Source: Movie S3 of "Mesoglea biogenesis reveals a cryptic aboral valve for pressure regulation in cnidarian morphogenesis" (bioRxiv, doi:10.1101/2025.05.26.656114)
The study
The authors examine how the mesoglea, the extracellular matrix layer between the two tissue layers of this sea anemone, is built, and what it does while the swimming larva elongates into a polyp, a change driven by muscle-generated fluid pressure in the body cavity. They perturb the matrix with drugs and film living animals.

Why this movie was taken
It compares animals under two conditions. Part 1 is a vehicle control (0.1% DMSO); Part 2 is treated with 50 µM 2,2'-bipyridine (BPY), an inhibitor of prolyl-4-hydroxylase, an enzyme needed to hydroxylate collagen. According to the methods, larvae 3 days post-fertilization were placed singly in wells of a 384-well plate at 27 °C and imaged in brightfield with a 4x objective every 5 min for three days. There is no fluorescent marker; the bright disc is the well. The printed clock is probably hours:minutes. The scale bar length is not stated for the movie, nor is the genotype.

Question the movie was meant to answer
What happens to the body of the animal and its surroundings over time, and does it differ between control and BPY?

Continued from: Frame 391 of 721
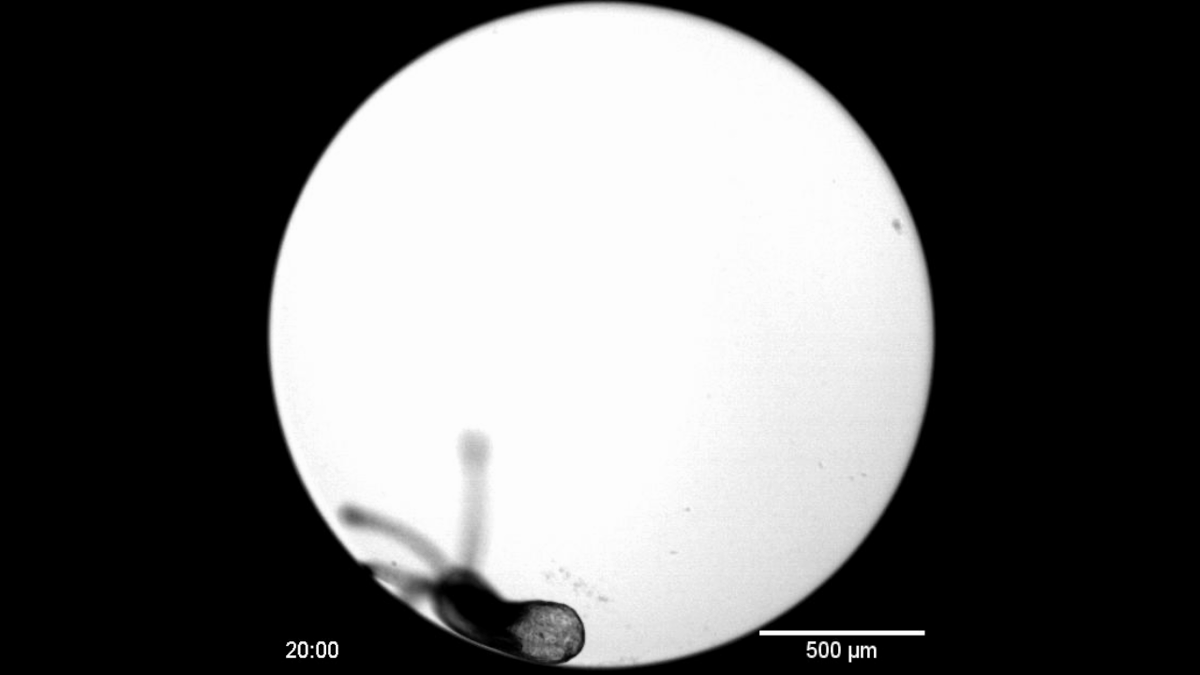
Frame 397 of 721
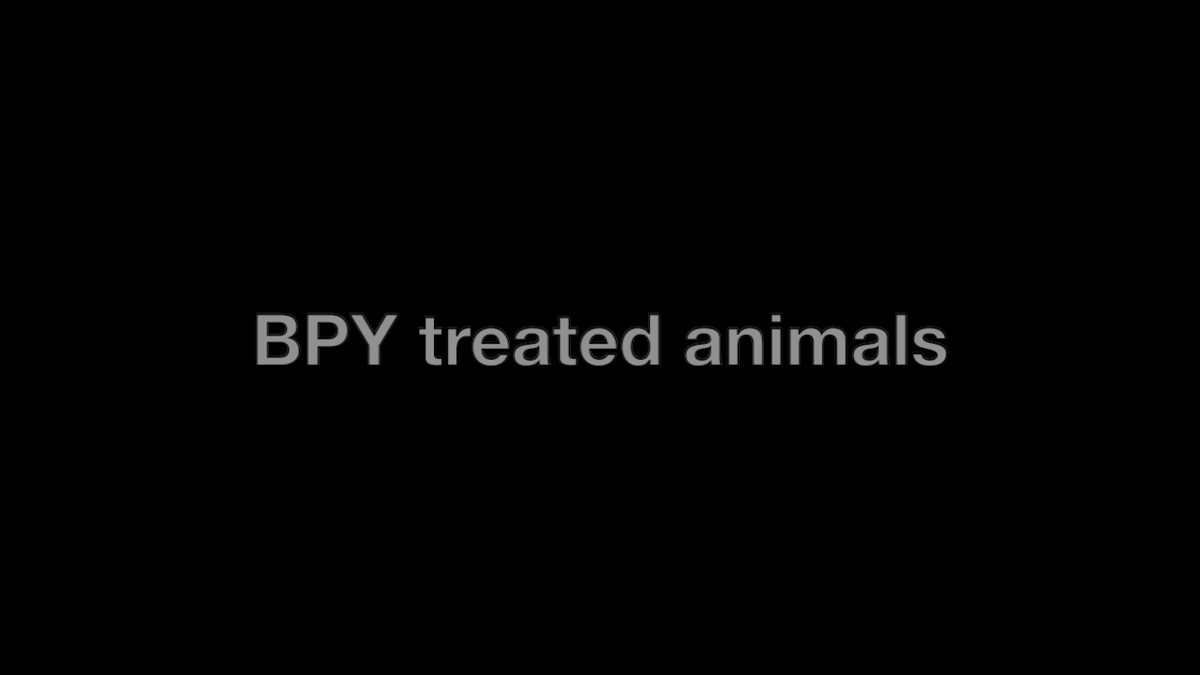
No animal is on view, so nothing new can be said about its behaviour. The "BPY treated animals" card strongly implies that the preceding polyp was the DMSO control. Its probable aboral release would then have occurred with collagen hydroxylation uninhibited: one whole-body squeeze, a patch of specks beside the foot, and a narrower chamber that kept a closed outline. This weakens my early idea that a leak would mark drug-damaged matrix, and favours a normal, resealing outlet or a small breach that closes quickly, though one animal cannot decide between them.

The treated animal now tests what the collagen adds. If BPY leaves newly made mesoglea weak, the wall might bulge more, release larger or repeated masses, or fail to recover its shape. Collagen laid down before treatment could still hold, and a weak wall or impaired muscle might build too little pressure to expel anything. The starting body shape must be compared first, because the drug may already have altered elongation.

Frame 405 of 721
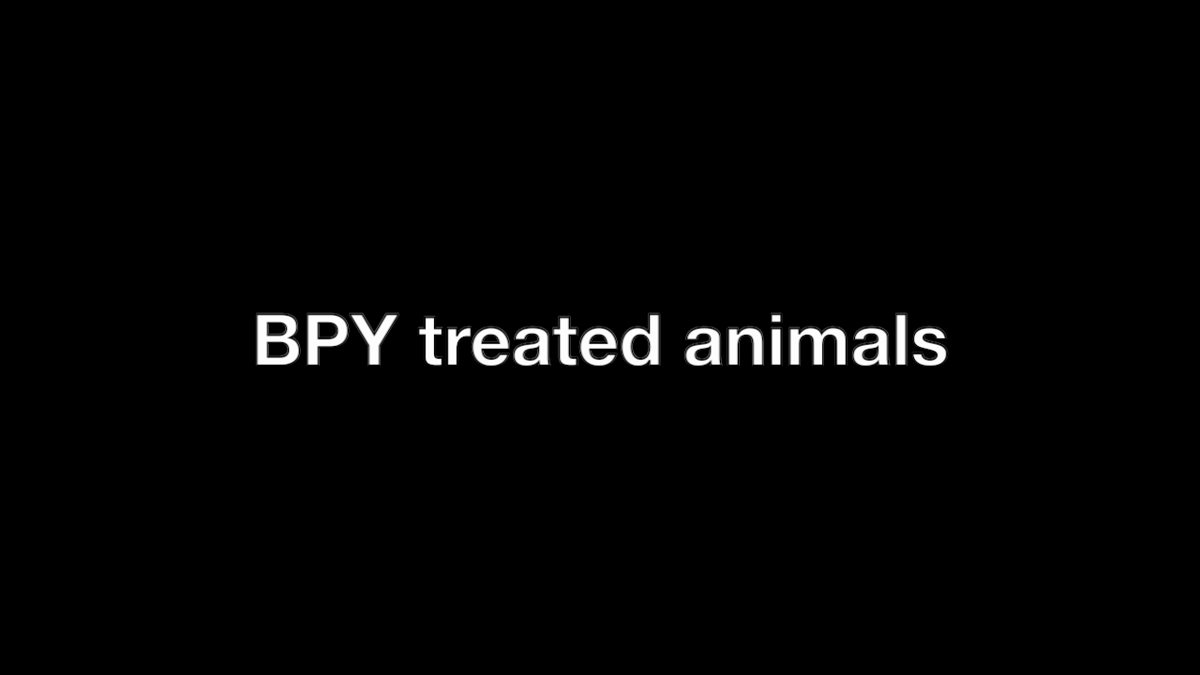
No treated animal is on view yet; the card still reads "BPY treated animals", so the biology has not visibly changed and the effect of the drug on body shape or leakage remains open. The card calls them "animals", whereas the control section was headed "Primary polyps", so it does not tell us whether they completed elongation.

One comparison will be especially useful when an animal appears. The probable control release followed a strong whole-body squeeze. If a BPY animal loses material without such a squeeze, its wall or outlet probably gives way at lower pressure, as weak collagen would predict. If it squeezes equally hard and releases a similar small patch, reduced collagen hydroxylation probably matters little for this step.

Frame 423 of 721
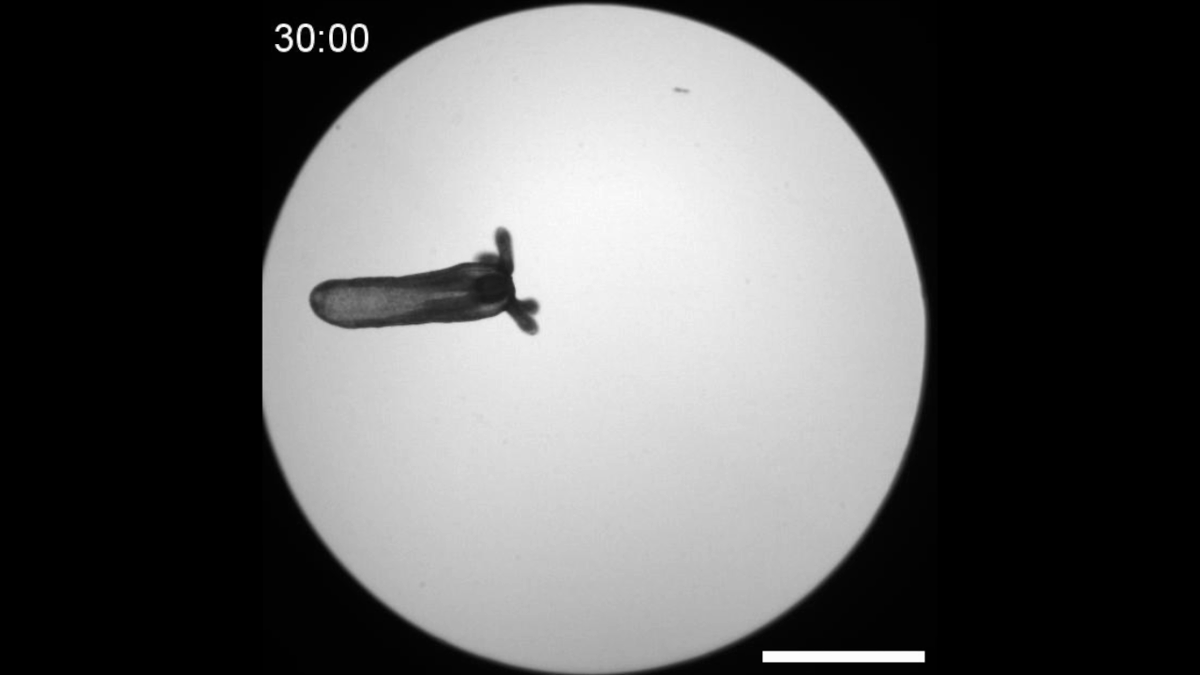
The BPY-treated animal has also become a polyp, so the drug has not stopped it from forming a column, a mouth region with a probable dark pharynx, and at least four tentacles. The column is straight and roughly four times longer than wide, about 620 by 150 µm if the bar again marks 500 µm. Collagen made before treatment, or incomplete inhibition, could have supported this shape.

Its tentacles are stubby, about 100 to 140 µm long against several hundred in the control. They may be less inflated, contracted or less grown, and one frame cannot separate these.

Dark bands, probably mesenteries, run back from the pharynx toward a paler aboral cavity with granular contents. The foot is smoothly rounded, with no bulge, gap or expelled material beside it, so this is a pre-leak baseline for the clip. The clock starts at 30:00, however, so earlier events are hidden and the stages may not match.

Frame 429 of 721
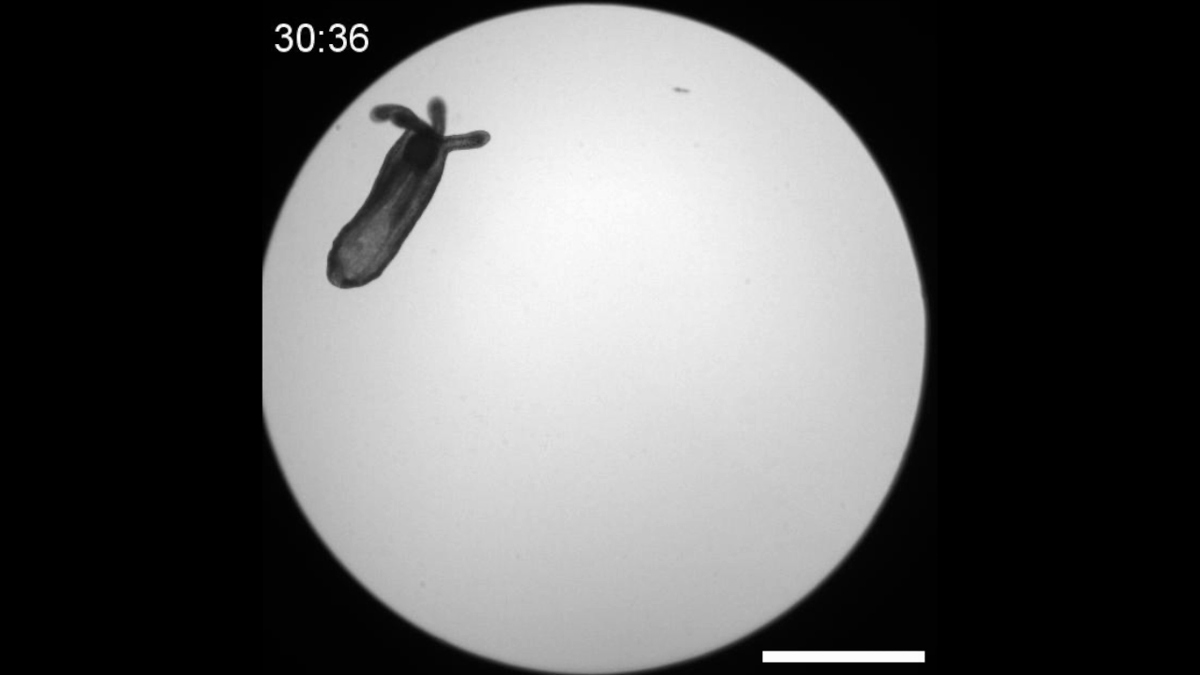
The BPY-treated polyp shortens and swings its head through about 55 degrees, pivoting near its foot, and its cavity contents stay inside. Between 30:00 and 30:24 the column shortens from about 620 to 550 µm in projection, while the aboral chamber widens from about 150 to 190 µm. Shortening with local widening fits longitudinal muscle driving fluid toward the thin-walled foot, so this treated animal can still contract and its wall still bears some pressure. Tilt or roll could contribute to the shape change.

By 30:36 the chamber has narrowed to about 170 µm without re-lengthening of the column. The foot rim looks darker and slightly puckered, perhaps from local contraction, but no material lies beside it. The turn could reflect unequal contraction around the column, ciliary drift, or both.

The tentacles change posture separately, and one reaches about 145 µm with a paler core between its walls, probably a fluid-filled lumen. They remain shorter than the control's longest tentacles. This squeeze is milder than the one preceding the control's release.

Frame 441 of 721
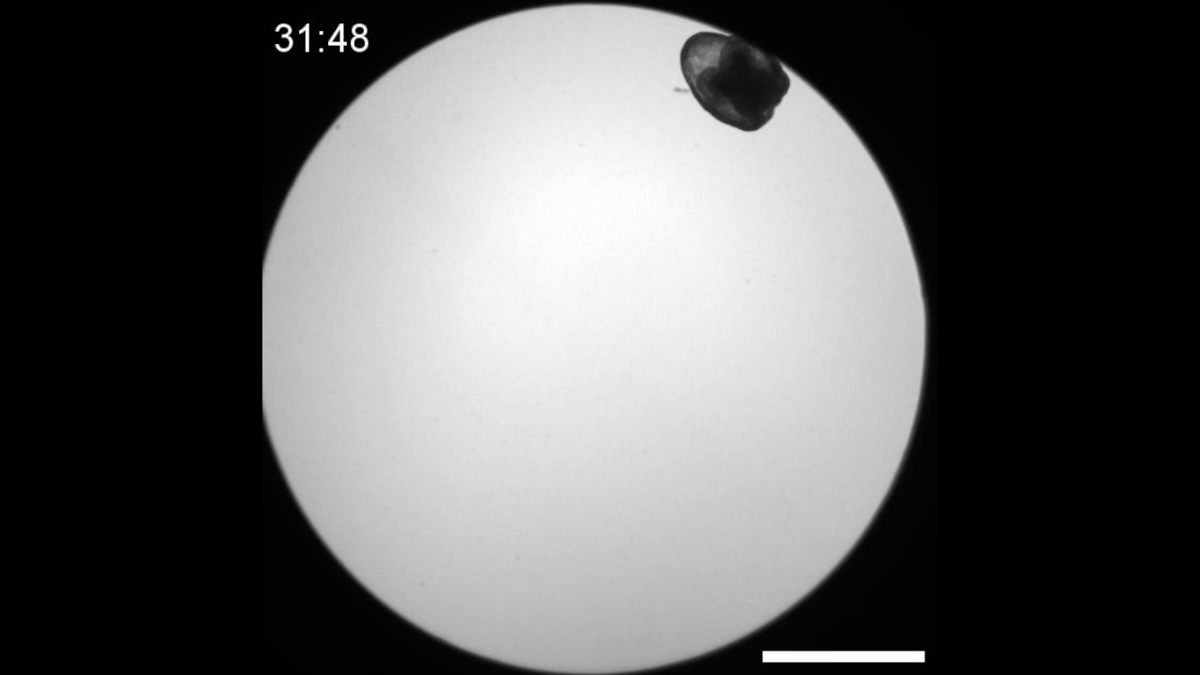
The BPY-treated polyp makes a whole-body squeeze, so its longitudinal muscles can still contract the column strongly. Until 31:36 it stays about 540 µm long and 170 to 190 µm wide, with tentacles out. By 31:48 it is a compact body roughly 330 by 270 µm, its tentacles reduced to lobes at the oral edge. The pharynx and mesenteries are probably packed together in the dark centre, displacing fluid into the pale aboral dome. An oblique view may exaggerate the shortening.

The dome is smooth and closed. Length lost against width gained suggests that volume is roughly conserved, so no large leak is evident; the small streak beside the foot was there beforehand. The treated wall therefore holds, at least for now, through a squeeze comparable to the one preceding the control's release.

The polyp also travels about 850 µm in that last clock step, probably by ciliary gliding, perhaps after losing a foothold. Its starting site is left clean.

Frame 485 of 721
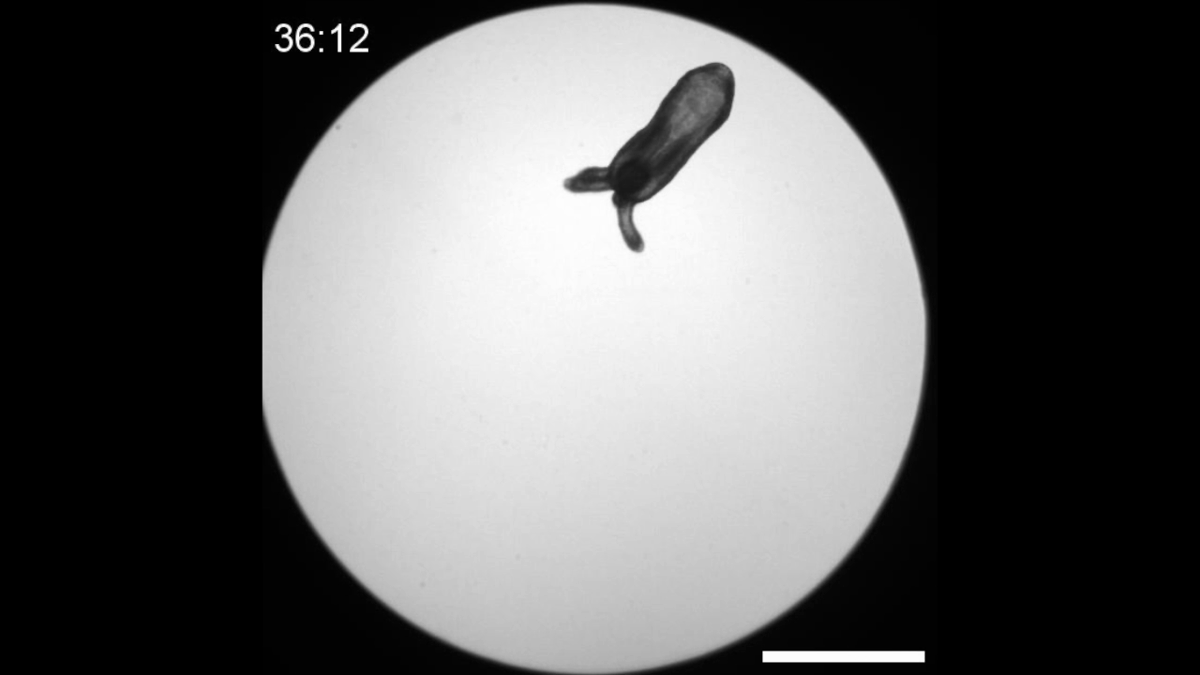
The BPY-treated polyp reverses its squeeze and refills its column and tentacles, so the wall has survived the contraction without visible leakage or lasting distortion. Within one clock step, by 32:00, it has lengthened from about 330 to 450 µm with tentacles out again, and by about 33:24 its projected outline is as large as before the squeeze. Relaxing longitudinal muscle would let the fluid spread back along the column, probably helped by circular muscle and elastic mesoglea. By 36:12 it is about 500 µm long and 165 to 170 µm wide. This argues against a large volume loss, although a small one could pass unnoticed.

Recovery is fast, whereas the later change is slow: the column swings through some 70 degrees near its foot, which drifts only modestly off the well wall. Ciliary drift or uneven contraction could do this. The tentacles fold near 34:36, then re-extend to about 150 to 170 µm.

The foot stays closed, with a small dark cap that may be local contraction. No new material lies beside it, and the older streak stays put as the animal moves, so it is probably unrelated debris.

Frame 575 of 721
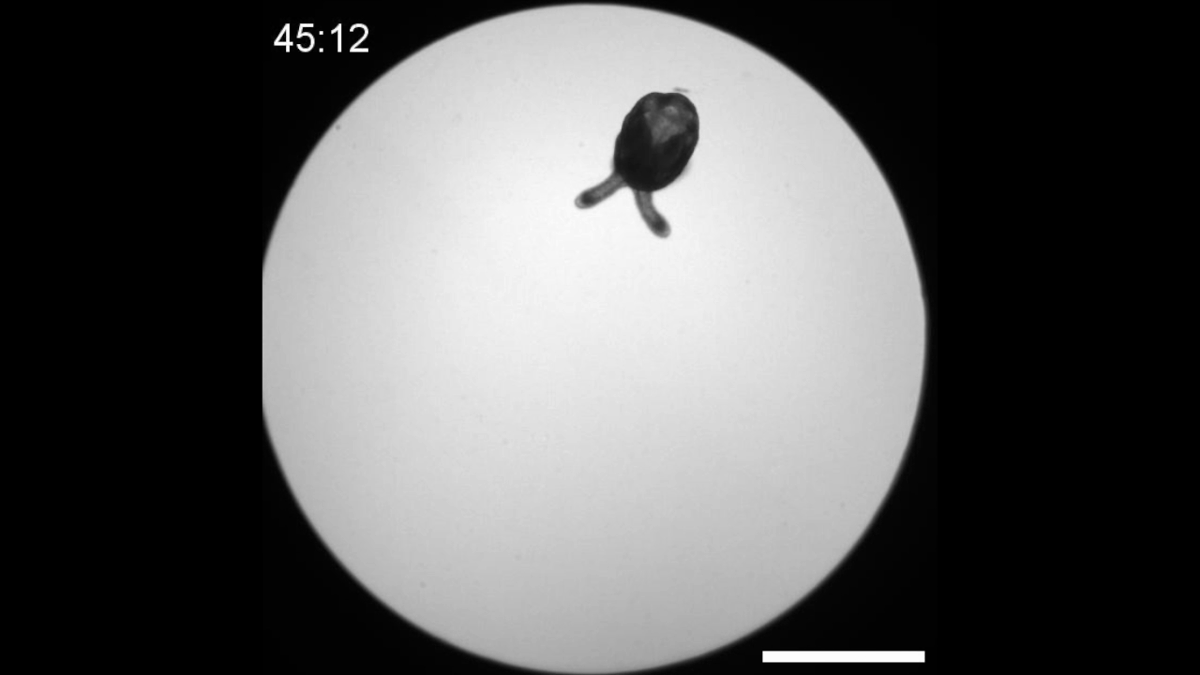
The BPY-treated polyp shrinks slowly, then squeezes abruptly and does not regain its earlier size. From 36:12 to 43:24 the column shortens from about 500 to 370 µm while the aboral chamber widens toward 220 µm. Sustained longitudinal contraction probably drives this, although a wall losing stiffness or an oblique view could contribute. One tentacle balls up at 40:36 and re-extends, so tentacles still act separately.

At 43:36 the whole body contracts within one clock step: the tentacles vanish, the mesenteries bunch orally and a thin, pale dome about 265 µm wide bulges aborally, as in the earlier squeeze. By 43:48 two tentacles are out again, but this time recovery is incomplete. The body's projected outline settles about 12% below its value at 43:24, and the polyp remains short and stout, roughly 310 by 240 µm at 45:12, with a smaller, folded pale cavity and a notched foot rim.

A faint wisp about 100 µm long appears just beyond the foot at 43:48 and fades over the next hour or so. With the lasting loss of outline, it suggests a small aboral release; denser packing of the contracted body could account for part of the loss. The compact dark streak beside it is debris on the well that was there before the animal arrived. No opening is visible.

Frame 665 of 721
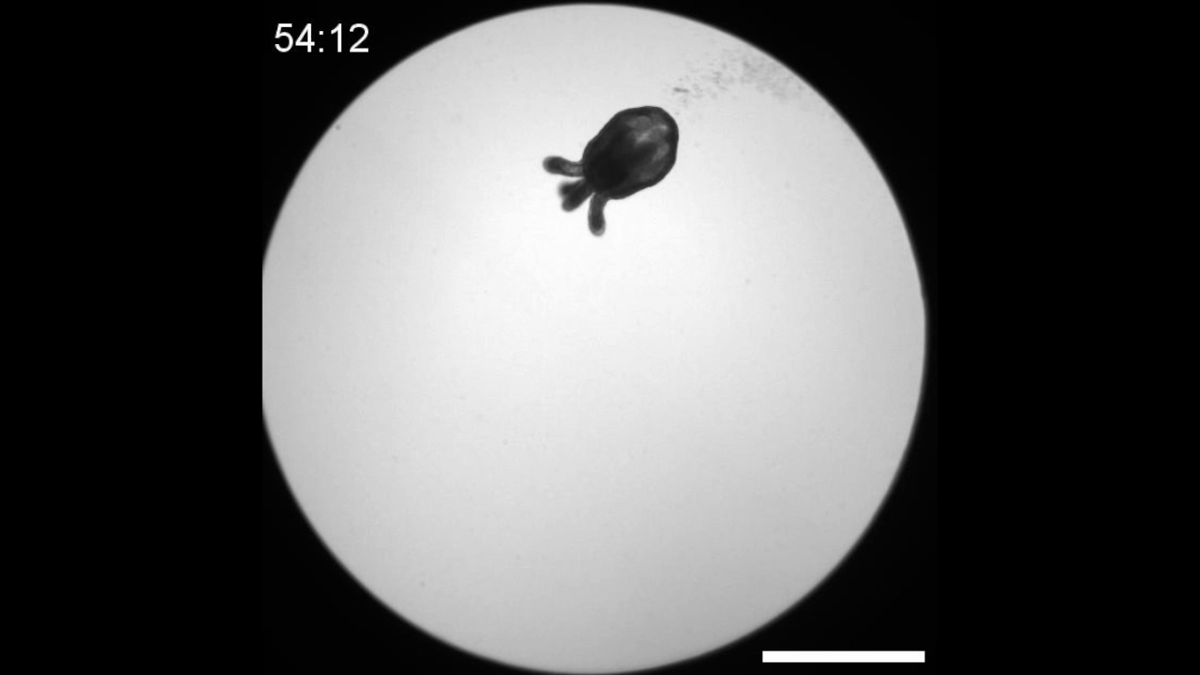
The BPY-treated polyp now releases probable cavity contents at its foot twice, each time shrinking abruptly and then refilling. At 46:48 it first balls up for one clock step, tentacles withdrawn and mesenteries fanned around a dark centre, yet no cloud appears and it re-extends by 47:00. A strong squeeze alone therefore does not guarantee release.

The first cloud appears between 48:00 and 48:12, reaching about 290 µm beyond the foot, away from the mouth. The body shortens and narrows in the same step, and by 48:24 its projected outline has lost about 20%, as expected if fluid left with the granules. The tentacles stay out, so any expulsive squeeze was milder or fell between views. By 51:12 the outline has recovered, probably by taking up water through the mouth, although relaxation would also enlarge it.

Between 52:12 and 52:24 the body collapses again, losing about 15% of its outline, and the cloud more than doubles and extends about 400 µm to the well wall. The matching sudden shrinkage makes a second release much likelier than drifting particles. Partial refilling follows by 54:12.

The foot regains a closed outline each time, which favours a resealing outlet or breach over lasting rupture. Both conditions show probable aboral release. The treated animal's is repeated and more extensive, consistent with weakened matrix, but one animal per condition cannot establish a drug effect.

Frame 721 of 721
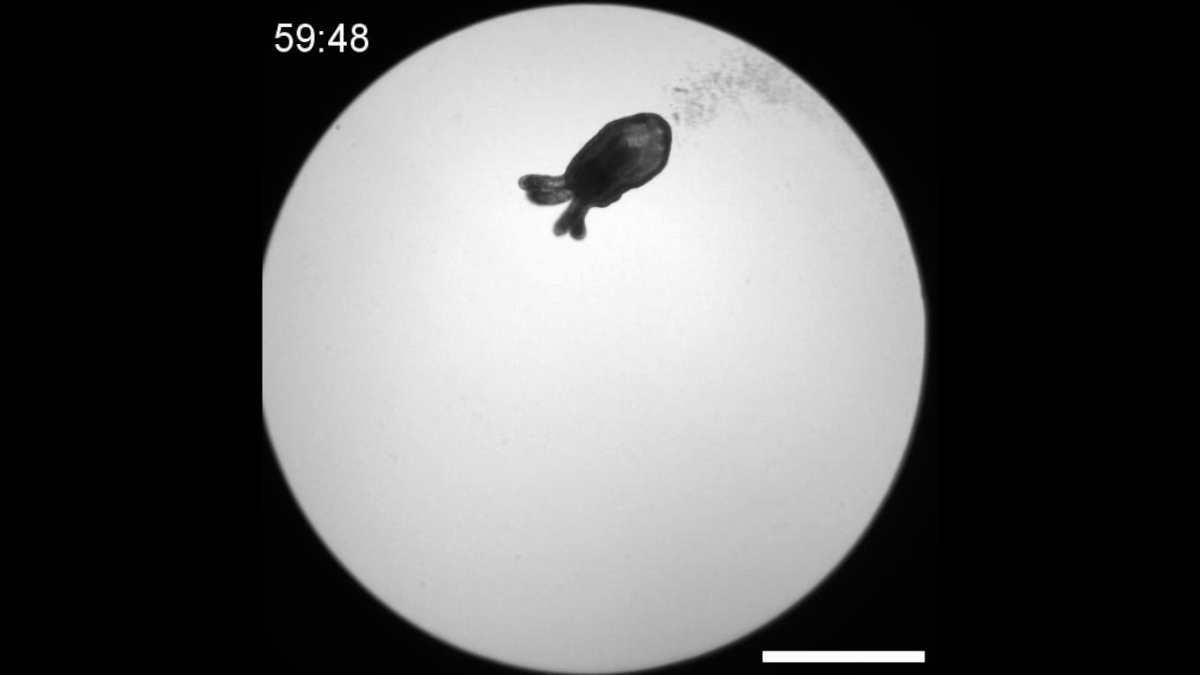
The BPY-treated polyp refills and then releases more cavity contents at its foot, probably twice. Its column grows from about 345 to about 400 µm by 57:00 while the outline enlarges slightly, so its stoutness was partly reversible muscle shortening rather than only permanent wall softening.

Between 57:00 and 57:12 a fresh, dense band of granules appears from the foot tip to the older cloud, and the aboral girth drops by some 15 µm in the same step. At 58:00 the polyp squeezes briefly, withdrawing most of its tentacles, yet the cloud gains nothing and the body re-expands by 58:12. Around 59:24 to 59:36 a smaller clump and further granules appear at the foot as the chamber narrows again, to about 190 to 200 µm at the end. The coincidence of new granules with loss of girth favours repeated releases over particles drifting back or coming into focus.

The foot remains rounded and closed, and the tentacles still extend and swing, so enough pressure survives to support them. Both animals therefore show probable aboral release without visible rupture. The treated animal's releases look more repeated and extensive, but the pair cannot establish whether weakened collagen is the cause.

